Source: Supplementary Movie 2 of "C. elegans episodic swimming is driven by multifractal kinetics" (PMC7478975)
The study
The authors keep single adult C. elegans worms in liquid in a microfluidic device (WormFlo), record their swimming for about a week, and analyse how periods of movement and inactivity are distributed in time, in wild type and in egl-4 (cGMP-dependent kinase) mutants.

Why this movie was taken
It gives an overview of a whole long-term recording of wild-type (N2) animals, loaded as young adults, in M9 buffer without an energy source. It is a transmitted-light view with no fluorescent marker; worm bodies appear dark. The device is an array of 108 disc-shaped chambers, one worm each, with a 0.1 mm loading port in each chamber roof and continuous buffer perfusion. Chambers are 2 mm across; a worm is about 1 mm long. Recorded at 20 frames per second but played about 10,000 times faster, so consecutive distinct images are many minutes apart and individual strokes cannot be followed. The printed clock runs from day 01 +H00M00 to day 06 +H18M44 (about 139 h; the first day is day 01).

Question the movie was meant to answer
How does the swimming activity of individual worms kept without an energy source behave over the whole recording, and how do individuals compare?

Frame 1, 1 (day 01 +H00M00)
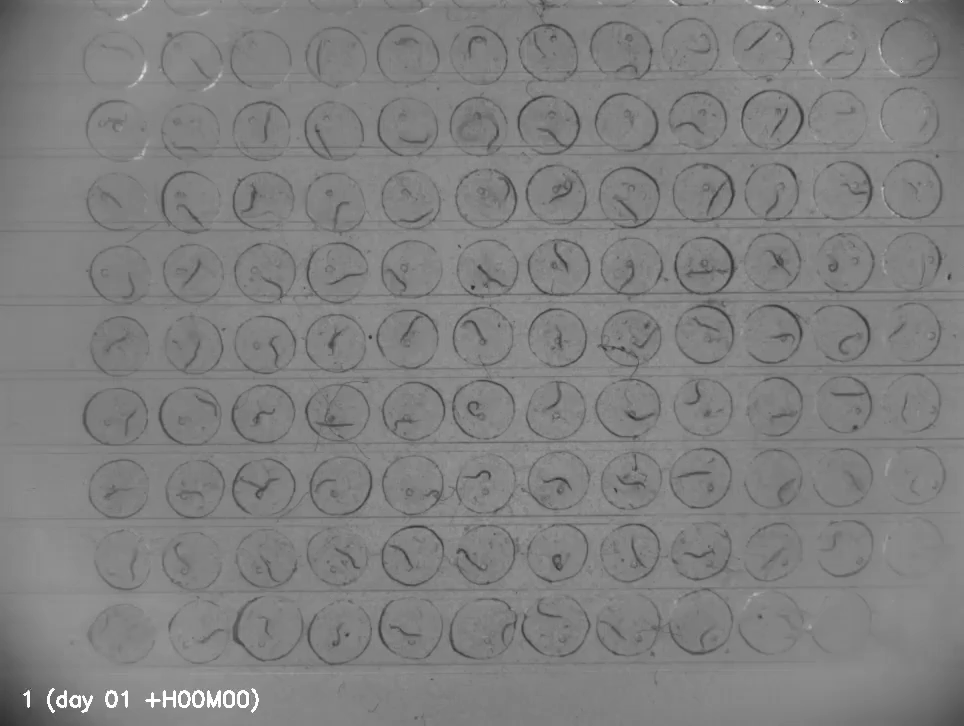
Nearly every chamber holds one young adult hermaphrodite, so the array is about a hundred separate nervous systems and muscle sheets that cannot touch one another. In liquid, C. elegans swims by alternating C-shaped bends, known from other work to run at roughly 2 Hz. Cholinergic motor neurons contract the body-wall muscle on one side while GABAergic neurons relax the opposite side, with proprioceptive feedback helping to pass the bend along the body. Each stroke costs ATP, and without bacteria in the buffer the worm must pay from glycogen and from fat stored mainly in the intestine. Perfusion probably renews oxygen and removes waste, but brings no fuel. The experiment asks how each animal divides its time between swimming and inactivity as those reserves shrink; the kinase EGL-4 is known to promote quiescence during swimming (PMC2834598).

At the start, most chambers contain a distinct, full-length worm, and neighbours hold different postures: shallow arcs, deep C-bends, S-shapes, one nearly closed hook and some straight rods. This variety shows no synchrony, but it does not mean that all are swimming. A companion real-time recording of the same animals in the same postures shows only about a quarter of the chambers moving at any moment of the first 30 seconds, and about 60 moving at some point in it. Many of these bent or straight bodies are therefore pausing, so swimming and rest already coexist at the outset. A few chambers, such as the first row's third and the second row's eighth, show no distinct worm.

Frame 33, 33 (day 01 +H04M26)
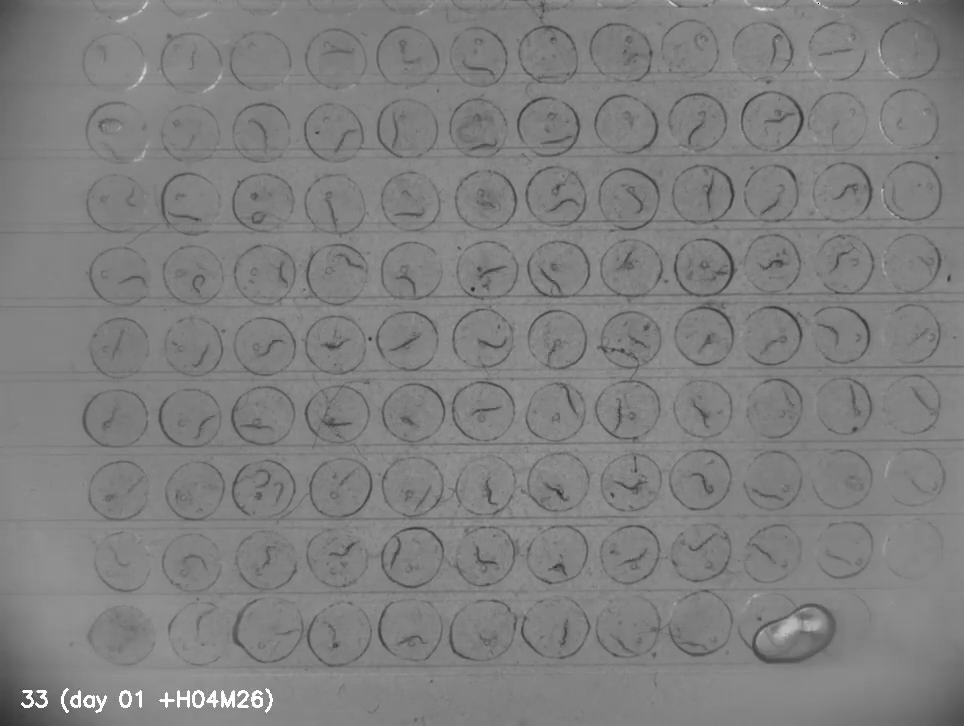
Over the first four and a half hours without food, the worms keep their motor circuits running. About a hundred animals take up a new posture or place in nearly every interval of about 17 minutes, and deep bends, S-shapes and hooks still occur late on. Neuromuscular drive and ATP supply therefore remain adequate, probably paid for by glycogen and intestinal fat; bodies show no obvious shrinkage or paling that would signal depletion.

This repositioning fits with the many momentary pauses at the start if most rests are still shorter than about 17 minutes. Neighbours share no common posture, as expected if each nervous system sets its own timing. Two animals are already limited. The worm in the sixth row's eleventh chamber, near the array's edge, turns through about a right angle in the first three hours with little bending and then stays put, and the one among fibres in the sixth row's fourth chamber flexes slightly before going still at about four hours, probably snagged. A bubble or droplet now hides one edge chamber, so its worm cannot be scored.

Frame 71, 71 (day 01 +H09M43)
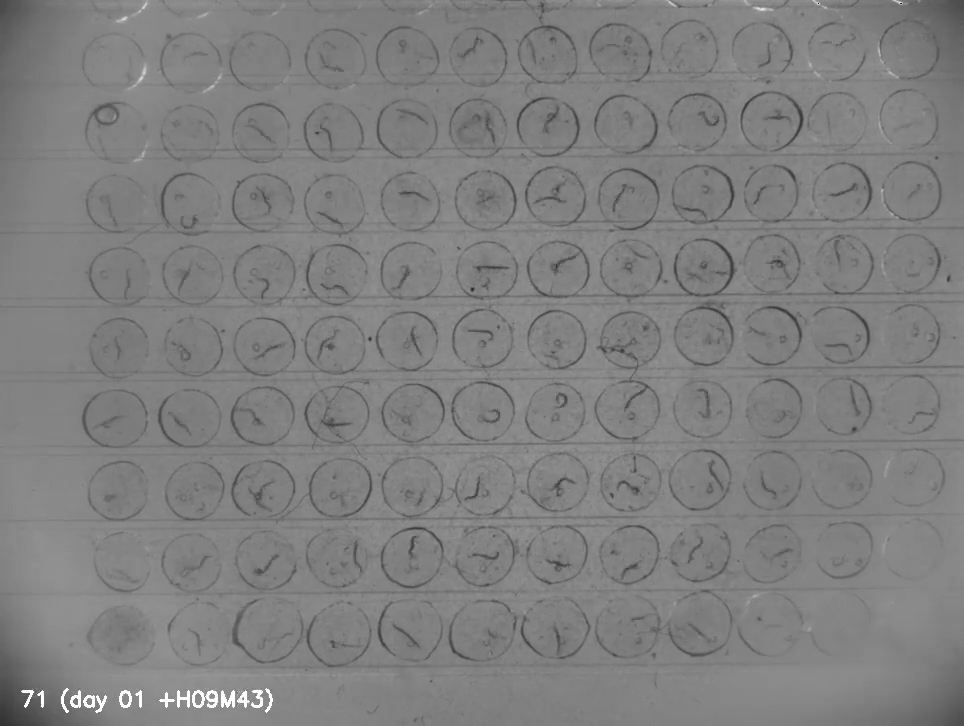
The worms are still mostly active at almost ten hours without food, so their reserves continue to fuel the motor circuit and body-wall muscle. About 90 of the 102 animals that were moving at the start still change posture or place in nearly every 17-minute step, and tight hooks, S-shapes and deep bends are present near the end. There is no shared pause, and bodies look hardly thinner or paler.

Individuals are beginning to differ. The sixth-row edge worm is a straight rod in nearly the same place throughout, and the fibre-bound worm in the same row's fourth chamber does not move either, so snagging is the likely cause there. The fourth row's sixth worm stops bending and turns slowly as a straight rod. The sixth row's fifth worm gathers into a dark clump beside its loading port and within about 20 minutes, soon after five hours, is no longer seen as a full-length body; it may have escaped through the port or left the focal plane. These cases look like individual accidents rather than starvation-induced rest. The droplet has cleared from the edge chamber, yet no full-length worm is distinct there.

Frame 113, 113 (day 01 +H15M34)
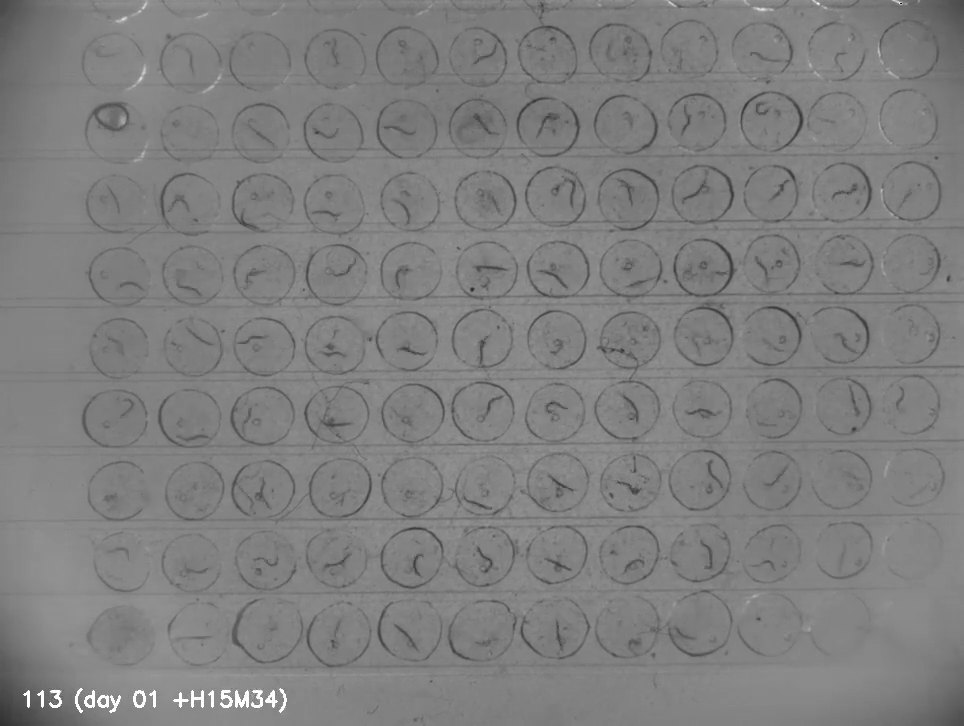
Most worms still keep their motor circuits and body-wall muscles working after 15.5 hours without food, but the first decline is visible. About 78 of 102 animals now change posture or place in nearly every 17-minute step, down from 90, while about 18 move only in some steps and a handful not at all. Deep bends, S-shapes and hooks persist in the active ones. The losses are scattered across chambers and times, so neither fuel depletion nor a common signal is halting the array at once.

The inactive minority is larger than before. The sixth-row edge rod and the fibre-bound worm have not moved, and two other straight, rod-like bodies, in the fourth row's sixth chamber and the bottom row's fifth, also keep position and angle throughout. Unbroken immobility for almost six hours while neighbours swim points to injury, trapping, prolonged quiescence or death in each individual, and only later movement would separate these. The straight body in the seventh row's fifth chamber fades until it is hardly distinct, and other bodies grow pale, so in some chambers the lost signal may be a body decaying or leaving focus rather than a living worm at rest.

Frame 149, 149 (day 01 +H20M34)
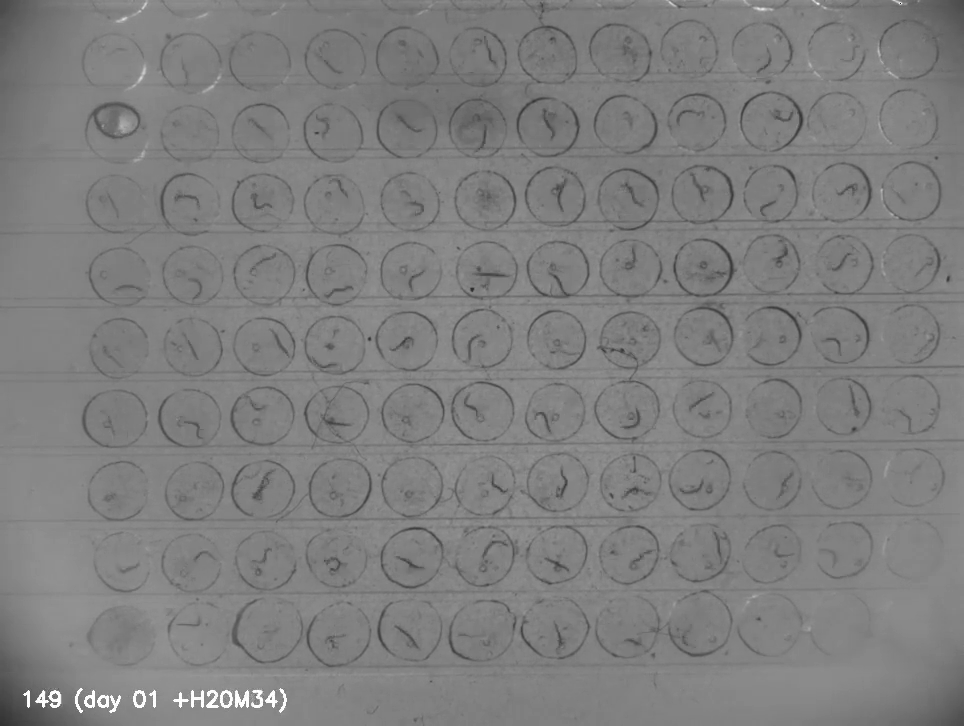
About 20.5 hours without food, most worms still have working motor circuits and enough ATP for swimming. About 72 of 102 animals keep taking new postures or places in nearly every 17-minute step, with deep C-bends, S-shapes and hooks throughout. Neighbours are not synchronised and share no pause; the number of steady movers is slipping slowly, one animal at a time.

Some inactive bodies do move a little. The fourth-row sixth worm pivots near 19 hours, returns partly and ends lying lower in its chamber, so it is not firmly stuck. The second row's third worm swings to level for about three hours, then upright and back to a diagonal. Both stay straight, so buffer flow may be turning limp or rigid bodies; weak or occasional muscle activity is the alternative. The bottom-row fifth worm also tilts, slightly curved, at about 17 to 18 hours before resuming its former angle, which makes rest or weakness possible and death less certain. Only the sixth-row edge rod and the fibre-bound worm hold position and angle throughout. In a few chambers, such as the seventh row's fourth and fifth and the third row's sixth, a full-length body is no longer distinct.

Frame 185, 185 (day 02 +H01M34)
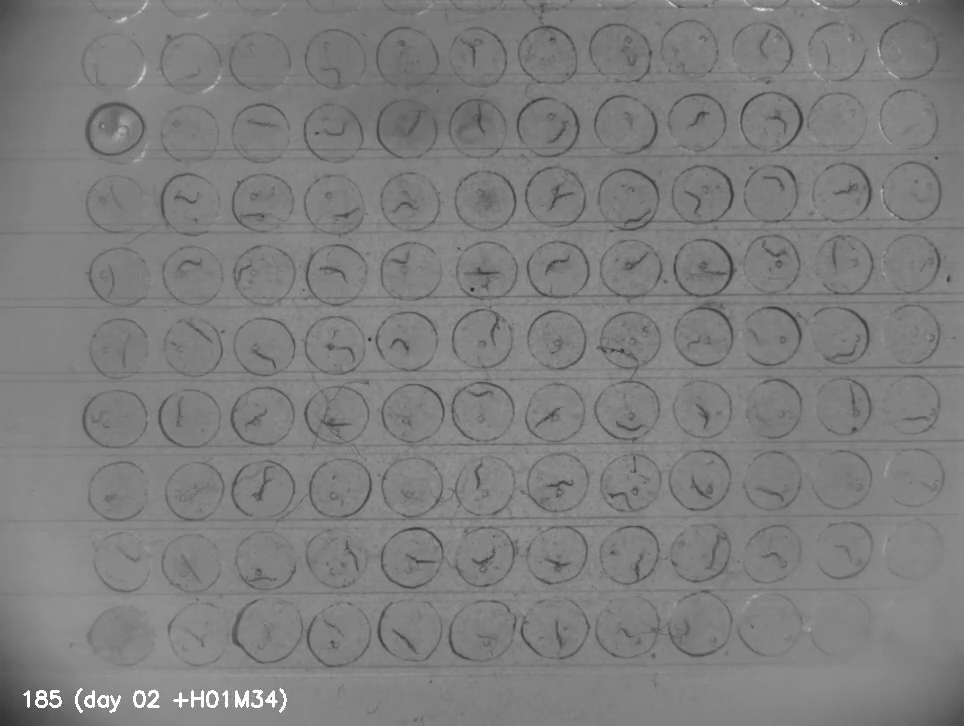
Past 25 hours without food, most worms are still fuelling their motor circuits and body-wall muscles from internal reserves. About 71 of 102 animals change posture or place in nearly every 17-minute step, much as in the previous five hours, and S-shapes and deep bends persist to the end. There is no shared pause, but roughly 30 animals now move only sometimes, not at all, or are no longer distinct.

The contrast with the inactive minority sharpens. The fourth-row sixth worm tilts, stays tilted for several samples and returns, while the second row's third swings back and forth. Both remain straight, which favours passive turning by flow over swimming, though weak muscle activity remains possible. The bottom-row fifth worm swings towards level at about 24 hours and back, so it is not firmly fixed either. The sixth-row edge rod and the body held among fibres in the same row's fourth chamber have not moved.

A bubble or droplet expands to nearly fill the second row's first chamber; if it is gas, any worm there has lost its normal swimming medium and cannot be compared fairly.

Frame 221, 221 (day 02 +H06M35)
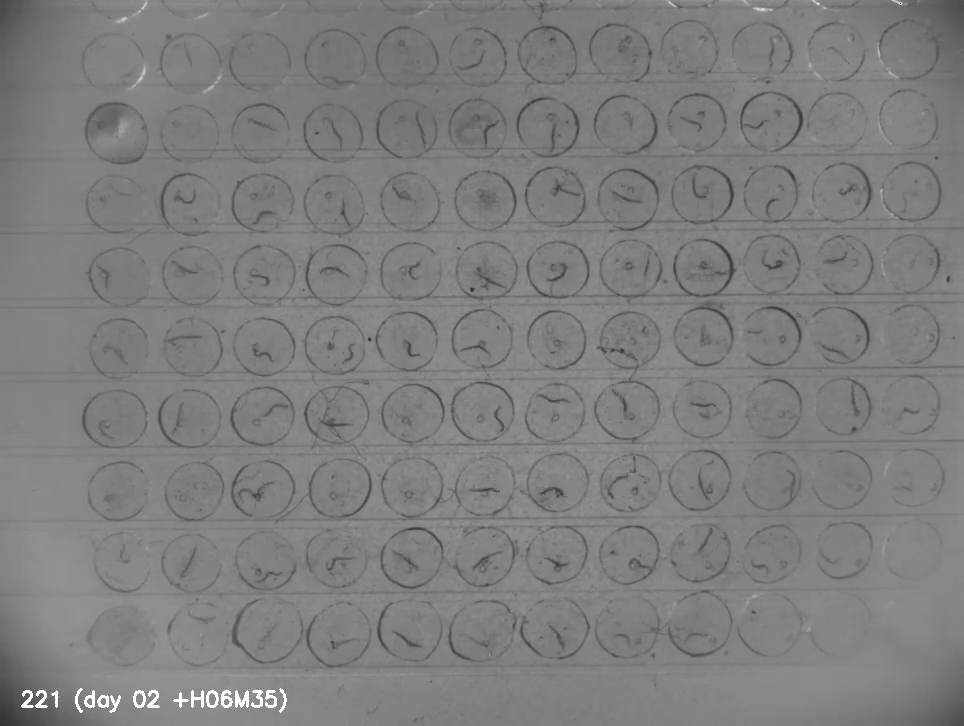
At about 30.5 hours without food, most worms still drive their body-wall muscles from stored fuel, but the steady movers have dropped to about 62 of 102, from 71 five hours earlier. Those animals appear in new places and postures in nearly every 17-minute step, with C-bends, S-shapes and hooks persisting. The losses are scattered and neighbours stay out of step, so the array is declining through individual stops rather than a common pause.

Several stops can be followed. The third row's fourth worm bends until about 26 hours, then stays near one wall, mostly straight, with its angle shifting by small steps. The fifth row's second worm straightens and settles across its chamber, and the eighth row's second straightens beside its port. Each could be quiescent, weak or partly snagged; later wide-ranging movement would favour rest over damage.

The fourth row's sixth worm again changes angle without bending, which fits passive turning better than swimming, and the bottom-row fifth changes angle slightly. The sixth-row edge rod and the fibre-bound body remain fixed. The bubble or droplet now fills the second row's first chamber, so that animal cannot be scored.

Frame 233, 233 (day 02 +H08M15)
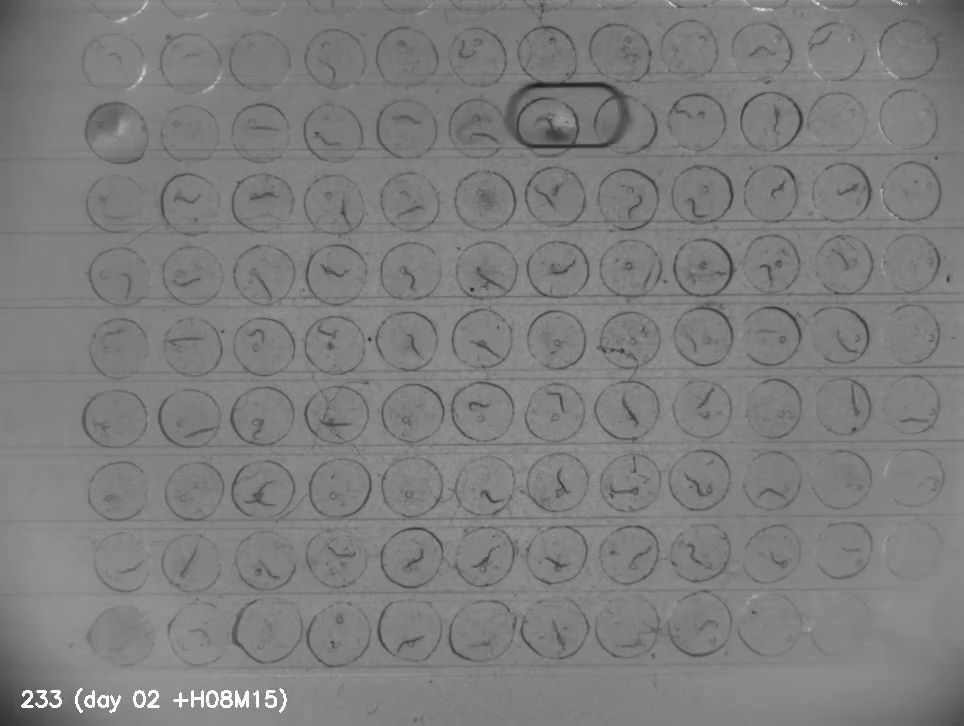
Many worms keep their motor circuits and body-wall muscles working at about 32 hours without food. About 65 of 102 animals still move and change bend in nearly every 17-minute step, neighbours stay out of step, and no shared arrest occurs, although some 22 chambers show little or no movement.

The surroundings change abruptly for two chambers: between the last two samples, within about 17 minutes, a large bubble or droplet spreads across the second row's seventh and eighth. It crosses their walls, so it probably lies in the perfusion space above them. The seventh worm had been repositioning until then and is still visible beneath. If this is gas, it could block buffer exchange or pin the worm by surface tension, so any arrest there should not be read as starvation-induced rest.

Straight bodies in the fifth row's second and eighth row's second chambers stay put, and the third row's fourth worm remains near its wall. The bottom-row fifth worm, by contrast, takes several different angles and bends in under two hours, ending with one end kinked. Flow alone would turn a body more easily than bend it, so the worm is probably alive, and its earlier stillness of more than six hours was inactivity or snagging rather than death.

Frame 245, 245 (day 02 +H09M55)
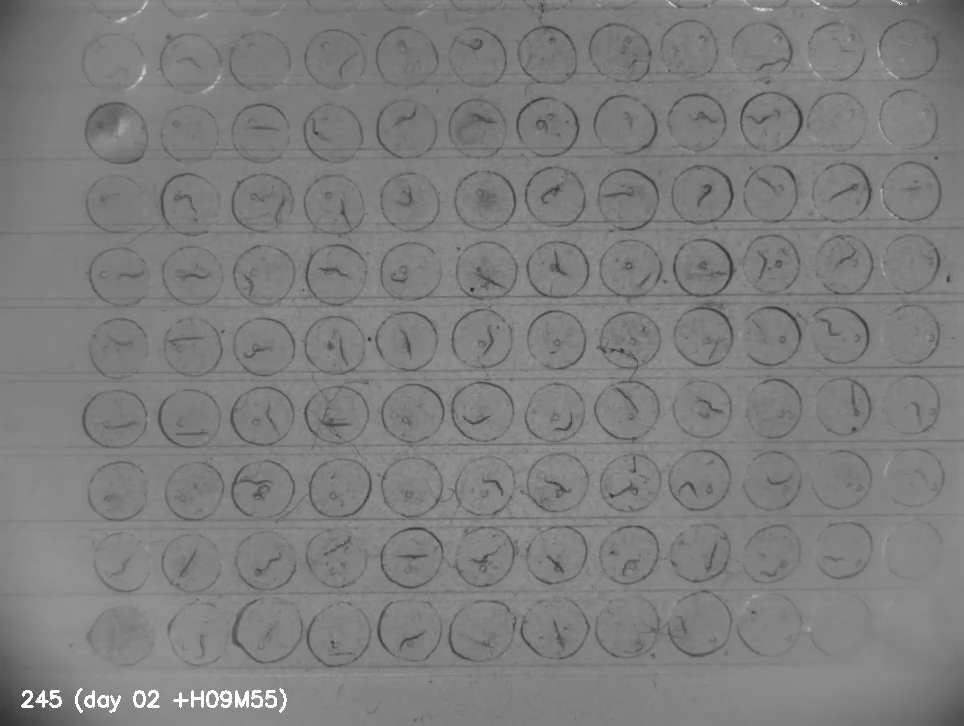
The seventh worm in the second row is still able to swim after its brief encounter with the bubble or droplet. The obstruction is gone within about 17 minutes, and the worm then appears in a new place or posture at every sample, ending tightly curled near the loading port. If it was gas, any mechanical or oxygen disturbance left no visible motor deficit. The eighth chamber still shows no distinct full-length worm, so it offers no such test.

Elsewhere, at about 34 hours without food, about 63 of 102 animals keep cycling through deep bends, S-shapes and near-straight postures, so stored fuel, probably increasingly fat, still supports the body-wall muscle. There is no sudden or shared decline over this interval, but more than 20 chambers show almost no movement.

The bottom-row fifth worm, after its recent changes of bend, now keeps the same kinked outline for well over an hour. Movement followed by stillness fits intermittent activity better than death. The sixth-row rod, the fibre-bound body, and the straight bodies in the fifth and eighth rows' second chambers also stay put, while the third row's fourth worm remains beside its wall without wider movement.

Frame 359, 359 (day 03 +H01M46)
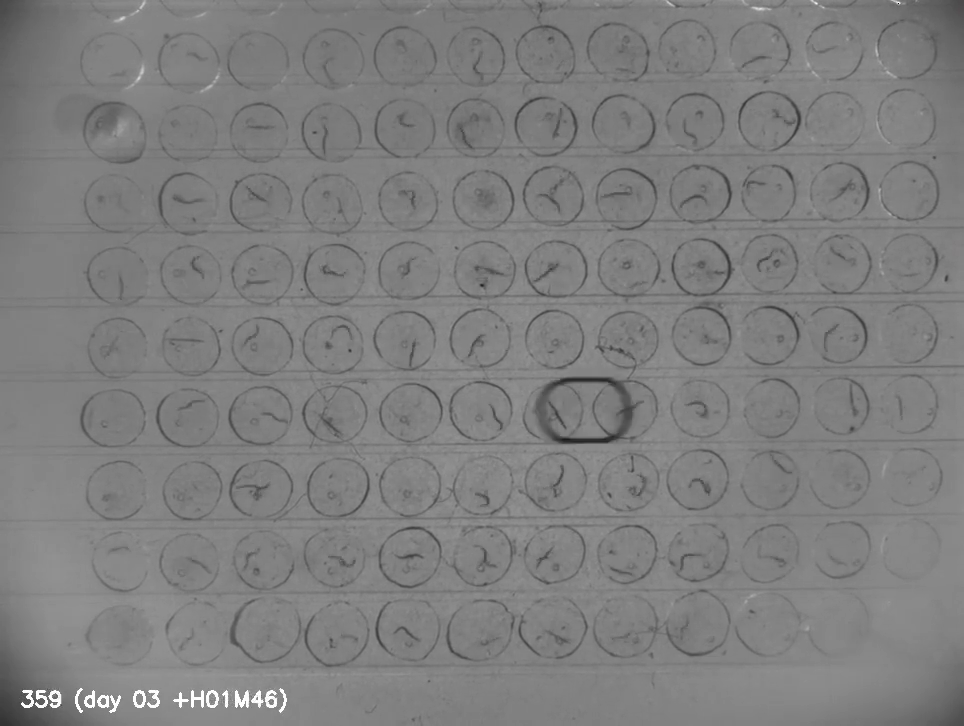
At almost 50 hours without food, the array is split. About 62 of 102 animals, nearly the same number as 16 hours earlier, still power their motor circuits and body-wall muscle from reserves and change place or posture in nearly every 17-minute step, with C-bends, S-shapes and hooks to the end. In about 27 chambers almost nothing moves, and in several of these the body has paled or lost its outline. The first wave of stops has therefore largely levelled off.

The bottom-row fifth worm changes bend several times, ending arched for about four hours, so it is alive and combines movement with rests of hours, or is weakly snagged. The eighth row's second worm also leaves its old angle, as a paler, kinked body. The fibre-bound body tilts, but flow could turn it. The sixth-row rod and the fifth row's second worm stay fixed, and the fourth row's sixth still pivots without bending.

The sixth row's seventh worm hooks and coils until about day 02 +H22, then becomes a straight rod near its port. Only at the last sample, some 3.5 hours later, does a probable bubble overlie it and the eighth worm. The seventh's arrest therefore came first, while the eighth was reposturing until the bubble arrived.

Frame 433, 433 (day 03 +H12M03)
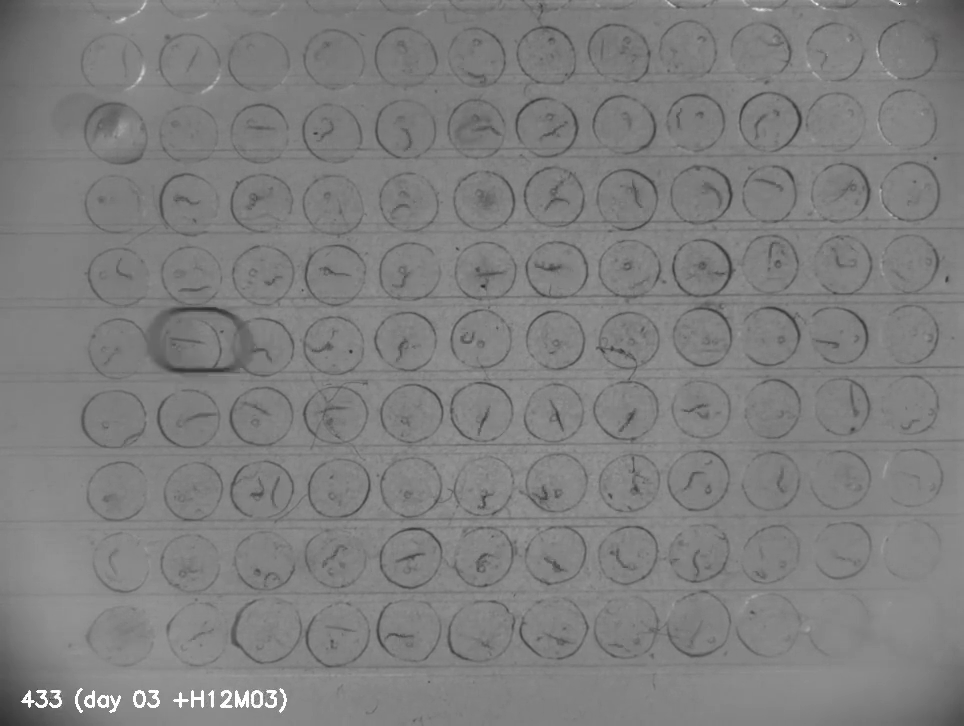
At about 60 hours without food, just over half of the animals still keep their body-wall muscles and motor circuits working. About 57 of 102 change place and posture in nearly every 17-minute step, and tight coils and deep bends persist, as in the fifth row's sixth worm, now curled into a ring. About 30 chambers show almost no movement, so decline continues slowly through individual stops, without a shared arrest.

The sixth-row bubble has cleared by the next sample, and its two worms differ. The eighth keeps swimming through hooks and bends, so the bubble left it no visible motor loss. The seventh stays a straight rod near the loading port, changing only its angle; because it had already stopped hours before the bubble, snagging, injury or long quiescence explains it better than the bubble.

The bottom-row fifth worm now shifts and bends repeatedly, which confirms that it is alive and that its earlier immobility was inactivity or snagging. The eighth row's second body dissolves into a diffuse clump beside its port, as if decaying, being consumed from within or leaving focus. The sixth-row edge rod stays fixed. Another probable bubble ends up over the fifth row's second worm, but that animal was already immobile.

